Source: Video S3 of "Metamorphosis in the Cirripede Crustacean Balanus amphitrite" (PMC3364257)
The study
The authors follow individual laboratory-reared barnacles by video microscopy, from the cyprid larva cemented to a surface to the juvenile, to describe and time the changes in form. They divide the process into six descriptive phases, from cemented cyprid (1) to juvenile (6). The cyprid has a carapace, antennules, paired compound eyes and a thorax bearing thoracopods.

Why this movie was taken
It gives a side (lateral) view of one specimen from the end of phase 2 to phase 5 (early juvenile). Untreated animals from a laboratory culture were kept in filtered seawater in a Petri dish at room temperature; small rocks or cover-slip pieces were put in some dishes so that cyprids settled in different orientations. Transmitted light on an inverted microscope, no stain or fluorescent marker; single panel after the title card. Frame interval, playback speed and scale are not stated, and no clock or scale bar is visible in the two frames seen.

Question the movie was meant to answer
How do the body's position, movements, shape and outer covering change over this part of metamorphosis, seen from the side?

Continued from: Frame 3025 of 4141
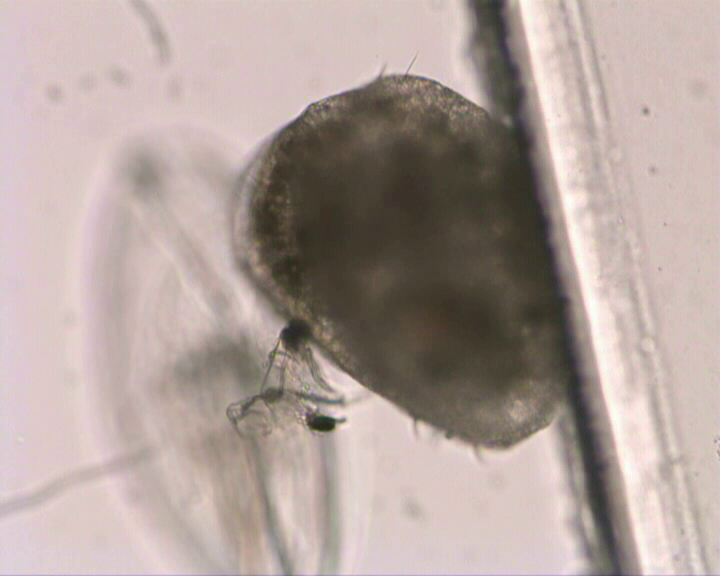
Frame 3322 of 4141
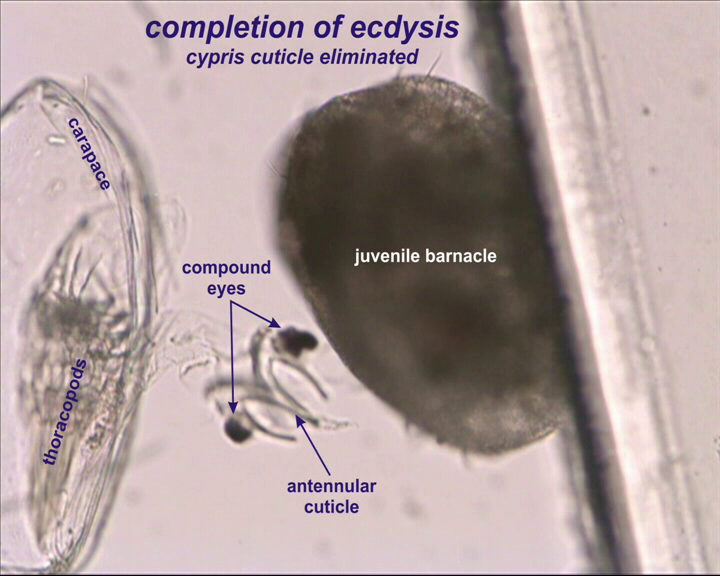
The juvenile completes its ecdysis: the carapace, limb cuticle, antennular cuticle and both compound eyes are now separated from the body. The body extends from its fixed attachment and pushes out a clear-rimmed rear bulge; the shell then moves away from the substrate, and the eyes and antennular cuticle follow and come off the ventral surface. When the body shortens and rounds up, they stay behind. Fluid pressure from muscle contraction probably drives the bulge, which may nudge the debris free, although drift could help.

A wrinkled film pulls taut between the eye and antennular remains and the shell, so the cast-off is probably one linked larval cuticle, and the departing shell may have drawn the rest after it. The clear rim comes and goes with the shell off, so unlike the beaded lining cast earlier it is probably living, flexible body wall.

The attachment holds without these antennular parts. Cemented antennule tips could remain hidden beneath and still carry the load, because in the authors' dorsal film of another specimen the early juvenile pivots on a small central attachment. The interval ends on a held, labelled image, so whether the body has stopped moving cannot be told.

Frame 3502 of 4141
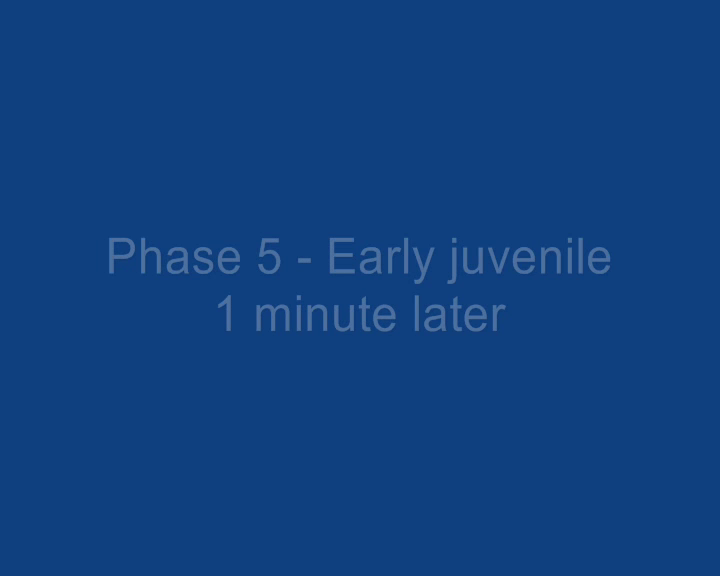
The juvenile shows no new change: its rounded body and the cast cuticle stay exactly in place until the view gives way to a card reading "Phase 5 - Early juvenile, 1 minute later". Even the loose debris does not drift, so the film was frozen for labelling, and nothing here shows that the contractions have ended.

The authors thus treat loss of the larval cuticle as the boundary with early juvenile life. One minute is too little for appreciable tissue growth or building of wall plates, so any new shape in the next view should come mainly from muscle and fluid pressure acting on a still-flexible covering. In crustaceans generally, cuticle is soft just after a moult and can be stretched before it hardens. Continued bulging would suggest that the contractions also shape or expand the juvenile, beyond their apparent role in shedding.

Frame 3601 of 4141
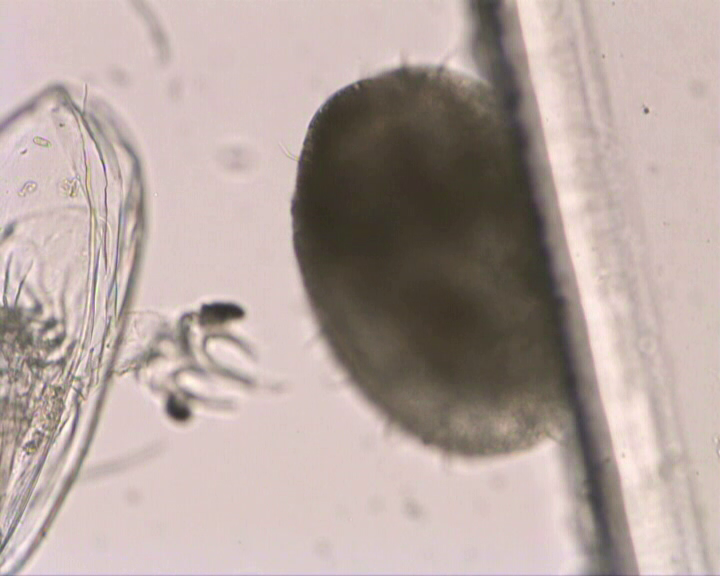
The early juvenile sits as a low, smooth dome, its long dimension running along the substrate; the late cyprid stood up from it. It was already this low before the card, and its height has changed by only about 5% since the last view, so the stated minute brought no visible growth. Muscles shortening the body against its attachment would push fluid and tissue sideways and produce this shape. Whether it is a settled form or one moment of a contraction cannot be judged, because no movement is visible yet. The broad outline does not mean broad adhesion: in the authors' dorsal film of another specimen the early juvenile is attached in the centre only.

The authors' card, "Thin cuticle allows continued body movements", supports the idea of a flexible new covering, as do the smooth outline and the lack of distinct wall plates. Short setae stand all around the exposed surface, so this cuticle was already patterned beneath the old one. The dense interior probably still holds much larval lipid to fuel the non-feeding juvenile.

The cast eyes flank the emptied antennular cuticle and remain joined to the carapace by a thin film, consistent with one continuous larval moult.

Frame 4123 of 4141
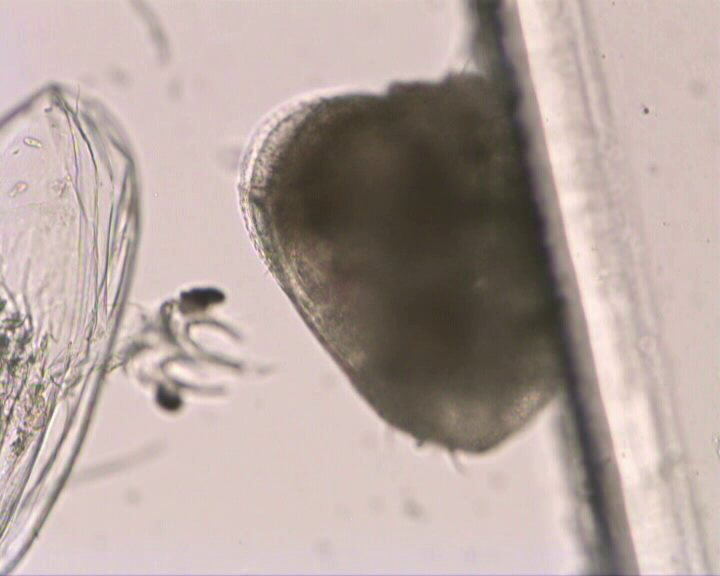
The early juvenile is still contracting and extending, so the low dome seen at the start of phase 5 was one posture, not its settled form. It rises into a blunt cone on its fixed base, gaining up to about a fifth in height, and pushes out a clear, finely textured rim at the free end. The apex leans dorsally, swings ventrally toward the cast cuticle, then back dorsally, the flanks alternately rounding and straightening. In the last part it shortens again, losing about a tenth of its height. Uneven muscle shortening around a fluid-filled body would produce such reversible bending, which growth would not.

The authors label the rim "apical crest bordering mantle aperture", which confirms it as the juvenile's own flexible body wall, its notch perhaps marking a fold at the opening. The cirri later feed through this aperture; in the authors' other side-view film very short cirri already beat just inside it about two minutes after shedding, but none can be made out here.

Angular steps form along the dorsal flank, probably creases in thin cuticle; no distinct wall plates can be seen. Movement outlasting the moult means contractions do more than remove the shell, perhaps helping to expand or shape the body before its covering stiffens, though no lasting change is shown.

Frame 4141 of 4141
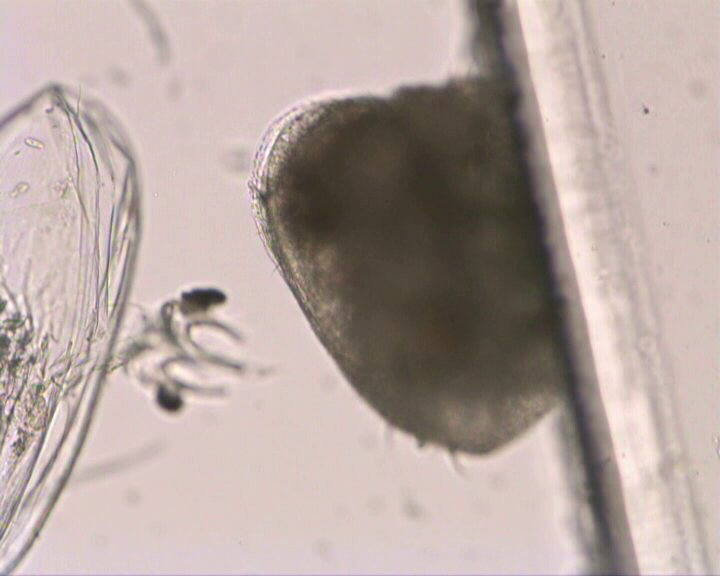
The early juvenile continues the shortening that was already under way as the film ends. Its apex draws back toward the fixed base by roughly another 3% of the body's height, the dark tissue behind the crest moves in with it, and the nearly straight flank facing the cast cuticle becomes more rounded. The cast cuticle does not move, so this is the animal's own contraction rather than drift. Muscles pulling the apex down on a fluid-filled body would produce this pairing, because the displaced volume has to go sideways. The steps on the opposite flank soften as the apex retracts, which supports reading them as creases in flexible cuticle rather than plate edges.

The movie thus closes mid-movement, without a settled shape. Over its course the body was raised, contracted within the carapace, shed it along with the linked larval cuticle, and kept changing shape afterwards. Hardening of the covering and plate formation must come later, beyond this record; in this species the exoskeleton stays organic at first and begins to calcify within about two days [PMC7540746].

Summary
The barnacle rebuilds its body around a fixed attachment, using muscle against a fluid-filled body, probably, to raise itself and leave its larval cuticle. Late in phase 2 (frames 325–532) the cyprid leans at about 20 degrees, with tissue already withdrawn from the carapace at both ends. After a labelled 60-minute gap it stands at roughly 60–70 degrees (frame 640), then contracts reversibly inside the shell (by frame 856). Fifteen minutes on (frames 901–1252) it is close to upright; the carapace first moves with the relaxing body, but hardly follows a second contraction. Within a further unrecorded 90 seconds the ventral side is exposed (frame 1387). Repeated contractions follow; the dorsal edge lifts (frame 2503, "1 minute later"), the rear and old limb cuticle separate (by frame 3025), and the antennular cuticle and both compound eyes come away (by frame 3322). One minute later the early juvenile, set with short setae, keeps bending and shortening (frames 3601–4141). Frame interval is unknown and some labelled stretches are frozen images, so only the labelled gaps give real time.

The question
The movie answers this well except for the raising and first emergence, which fell between views. Position is clear at stages: slightly raised (frame 532), steep (frame 640), close to upright (frame 901). Movements are clear: contractions begin inside the carapace (by frame 856), continue through shedding (frames 1387–3322) and outlast it (frames 3601–4141). Shape changes from a tapered cyprid to a broad-based juvenile that alternates between dome and cone, with no settled form. The covering is shown well: a detached but enclosing carapace, a staged release of one linked larval cuticle, then thin, flexible cuticle without distinct wall plates. One animal cannot show typical timing.

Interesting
First, both compound eyes leave as dark masses with the antennular cuticle, tied by a film to the carapace (frames 3322–4141). Eye shedding at ecdysis is also reported in another barnacle, *Scalpellum scalpellum* [PMC5842884], so the loss itself is expected; whether living eye tissue goes with the cuticle, rather than being resorbed, is not shown. Sectioning cast eyes, with staining for nuclei and photoreceptors, would test this.

Second, the animal stays put after the antennular cuticle is lost (frames 3322–4141). The broad base seen from the side suggests broad support, but the authors' dorsal film of another specimen labels the early juvenile as attached in the centre only, pivoting there and more firmly attached 20 minutes later. What remains glued, perhaps cemented antennule tips, is a guess. Imaging through a transparent substrate, with detachment-force measurements before and after shedding, would tell.

Third, contractions continue after shedding, and the apical crest bulges and withdraws (frames 3601–4141). They may shape or expand the body before its cuticle stiffens. The movement is certain, that function a guess. Reversible muscle relaxants applied after shedding, followed by measurements of juvenile shape and cuticle stiffness, would test it.

